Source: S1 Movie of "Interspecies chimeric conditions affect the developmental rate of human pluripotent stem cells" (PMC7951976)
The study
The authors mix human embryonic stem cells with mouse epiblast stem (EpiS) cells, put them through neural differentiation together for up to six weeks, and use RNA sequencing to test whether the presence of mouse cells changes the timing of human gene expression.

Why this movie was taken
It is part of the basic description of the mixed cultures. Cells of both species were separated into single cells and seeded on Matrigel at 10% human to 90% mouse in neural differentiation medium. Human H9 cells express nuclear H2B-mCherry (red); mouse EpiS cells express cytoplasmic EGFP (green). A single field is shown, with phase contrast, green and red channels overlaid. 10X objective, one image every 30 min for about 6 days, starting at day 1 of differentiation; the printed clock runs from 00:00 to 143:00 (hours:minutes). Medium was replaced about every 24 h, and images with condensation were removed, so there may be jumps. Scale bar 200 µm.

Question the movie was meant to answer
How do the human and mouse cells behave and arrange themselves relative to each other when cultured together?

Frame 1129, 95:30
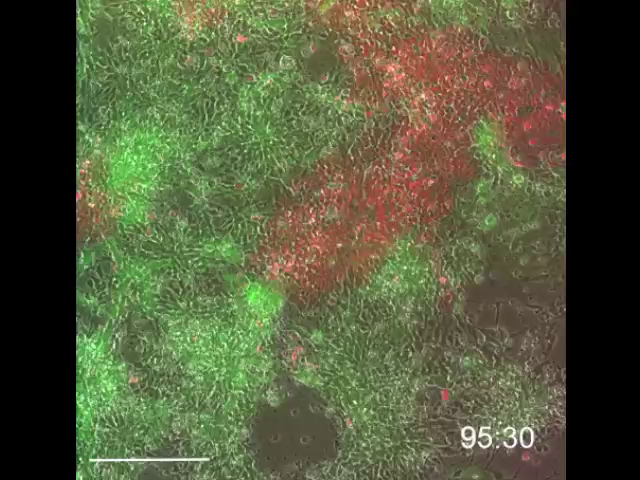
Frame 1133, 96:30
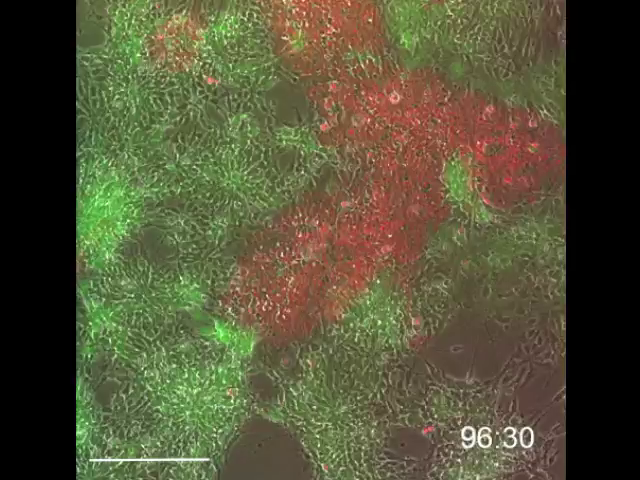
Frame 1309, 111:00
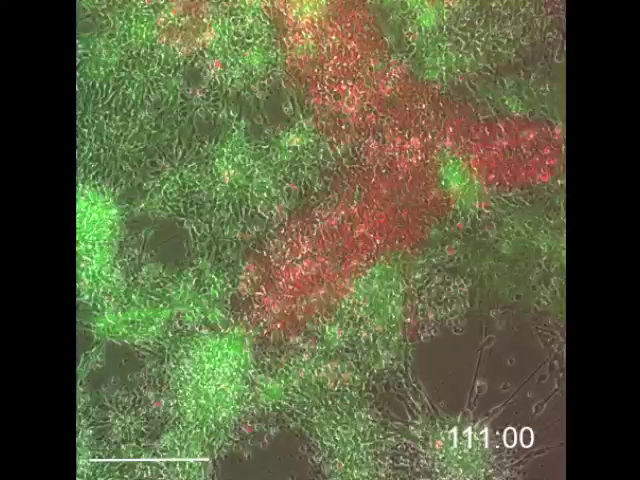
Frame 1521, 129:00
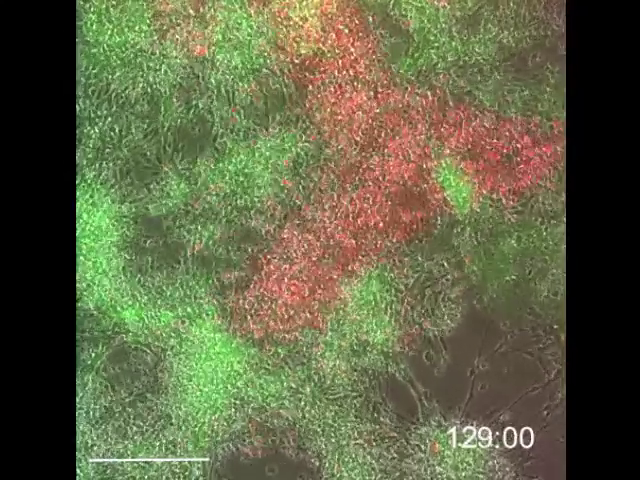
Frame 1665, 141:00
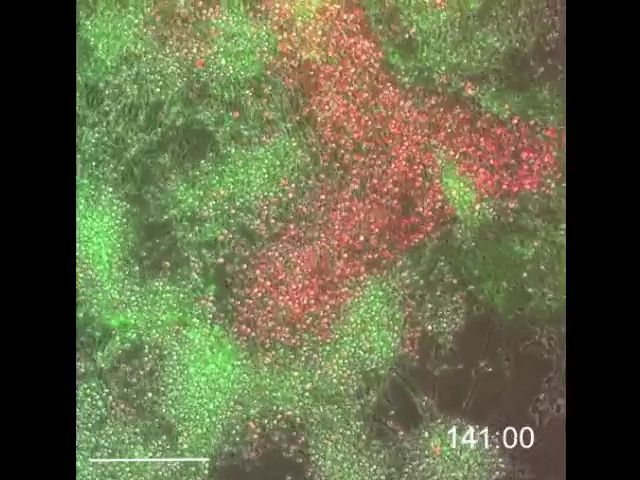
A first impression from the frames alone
A human-marked body stays at the hub of a mouse mound for about two days and through two medium changes. Seen in the sampled frames: a compact H2B-mCherry spot lies in this mouse tissue at 94:00 and 95:30. A spot is found at nearly the same tissue position, allowing for the field shift, at 96:30, 98:30, 102:30, 114:30, 118:30, 126:30, 129:00 and 138:30. At 142:00 and 143:00 it sits near the centre of a star-shaped mound with radiating spikes. Most other isolated H2B-mCherry bodies drift or vanish at medium changes, which is why the notes call them debris. This one behaves as if it were attached. Inference: it could be a small surviving human inclusion, a phagocytosed human nucleus or a trapped corpse. It may sit at the focus the threads radiate from, or be there by chance. A long-lived human cell or micro-cluster inside mouse tissue would be an exception to the territory rule and would have almost only mouse neighbours, the condition the study needs.

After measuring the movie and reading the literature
Drifting red human body lodges in mouse tissue
One red, human-marked body that stays in a clump of mouse cells for the last two days of the movie was not there before 90.5 hours: it appears to drift in, lands, tumbles for hours and is then held as the mouse cells gather at that place, so it is probably a trapped dead cell, although a living one is not excluded.

The first reader noticed a compact H2B-mCherry body in a mouse mound at the lower right and asked whether a human cell had survived there as the hub. The tests that would decide life or death, and whether the body lies on or inside mouse cells, need a death marker and depth, and cannot be run on this overlay. This is one body and one event.

The body is real and is followed at every 30-minute image from 90:30 to 143:00. At the last field shift it keeps its place in the tissue to about 5-10 px. At the earlier one local registration disagrees by 2-22 px, so attachment then is undecided.

Its history changes the reading. The site is empty of it at 90:00. A similar red doublet lies at the upper right at 89:30 and about halfway at 90:00, 140-150 µm from each next position, and the body appears at the site at 90:30 as two red lumps in a round outline. The drift link is inferred from shape, redness and direction; other isolated red bodies are in the frame at those times. The sudden appearance does not depend on the link.

For five hours after landing the body turned a median 49° between images. From about 106 h it moved with the tissue to about half a pixel. Green signal around it rose from zero at 98-100 h to about 29 at 114:30, so mouse tissue gathered around or under a body that was already there. Mouse tissue stood next to the site before that. At the end the body is 27 µm from the mound centroid, a position that a random point would match or beat about one time in five. A hub role has no support, though with one mound the cause is untested.

The body did not divide, spread or grow. Against death, its raw red signal is almost unchanged, 70 at first and 63 at the end; the apparent dimming in my redness index is mostly added green. I therefore put a trapped or engulfed dead cell at about 70% and a living cell that settled at about 25%.

Such lodging is rare. In S1, 2 of 35 sudden arrivals stayed at least 20 h and 27 were gone at the next image. In S2, 1 of 75 was linked that long, unreliably, so there is no clear repeat.

The source paper's text and Fig 2 give same-species clustering only; its flow plots show a few per cent double-positive events with simpler explanations. Clearance of dead cells by embryonic cells and human cell death beside mouse EpiS cells are known. What remains is one timed, ordinary example.

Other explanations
(a) Living human cell or pair that floated in, settled and integrated, about 25%. For: raw red is kept; two lumps could be two nuclei; it becomes fixed in the tissue. Against: rounded and tumbling for at least 5 h; stays a compact doublet with no division or growth.
(b) Different bodies replacing each other, about 2-3%. For: the first field shift leaves a 2-22 px uncertainty. Against: no missed time point by three linkers.
(c) Human inclusion resident since seeding, under 2%. Against: site empty of it until 90:00. This does not depend on the drift link.
(d) Body organises the mound or threads, under 3%. Against: mouse green tissue was already beside the site, green reaches the body later, position not notably central. One mound only, so cause is untested.
(e) Display artefact, under 1%: it moves with the field.

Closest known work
Nearest opened: PMC8085119, mouse blastocyst cells engulf more than 20% of apoptotic neighbours, and it cites time-lapse of epiblast cells engulfing apoptotic bodies. Same: embryonic-type mouse cells taking in dead cells. Differs: same species, engulfment proven in 3D.
PMC8096873 (opened): commentary on Zheng et al. 2021; human PSCs die by contact-dependent apoptosis beside mouse EpiSCs. Same species and cell types, a source of human corpses; differs: pluripotent conditions, fate of corpses not described in the passages read.
PMC9537123 (opened): stem cells, neural stem cells included, phagocytose apoptotic fragments. Differs: cells and fragments deliberately fed; uptake shown.
PMC5101832 (not opened, abstract): ES cells enter MSCs by entosis.
Left as new: only one timed example of a human-marked body landing and then being held in condensing mouse neural tissue.

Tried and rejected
Withdrawn after checking: (1) that the body slipped 10-13 px at the first medium change; window-dependent, 2-22 px. (2) That its redness halved; raw red is nearly kept. (3) Any repeat of the landing and trapping in S2.
Back-tracking before 90:30 fell to background (redness 9-24) and was discarded.
Isolated-spot linking gave 518 tracks in S1, 4 of at least 40 h, this one second longest; the longest and another lie at or near human islands and some weak tracks may link noise. The other S1 arrival staying at least 20 h (44 h, frame 1156) is also beside the human territory.
Survival of isolated spots over field shifts: 17% of 23 (chance 3%) and 33% of 9 (chance 7%), against 87-89% between ordinary images (chance 11-13%). This fits loss at changes, but registration error lowers it too.

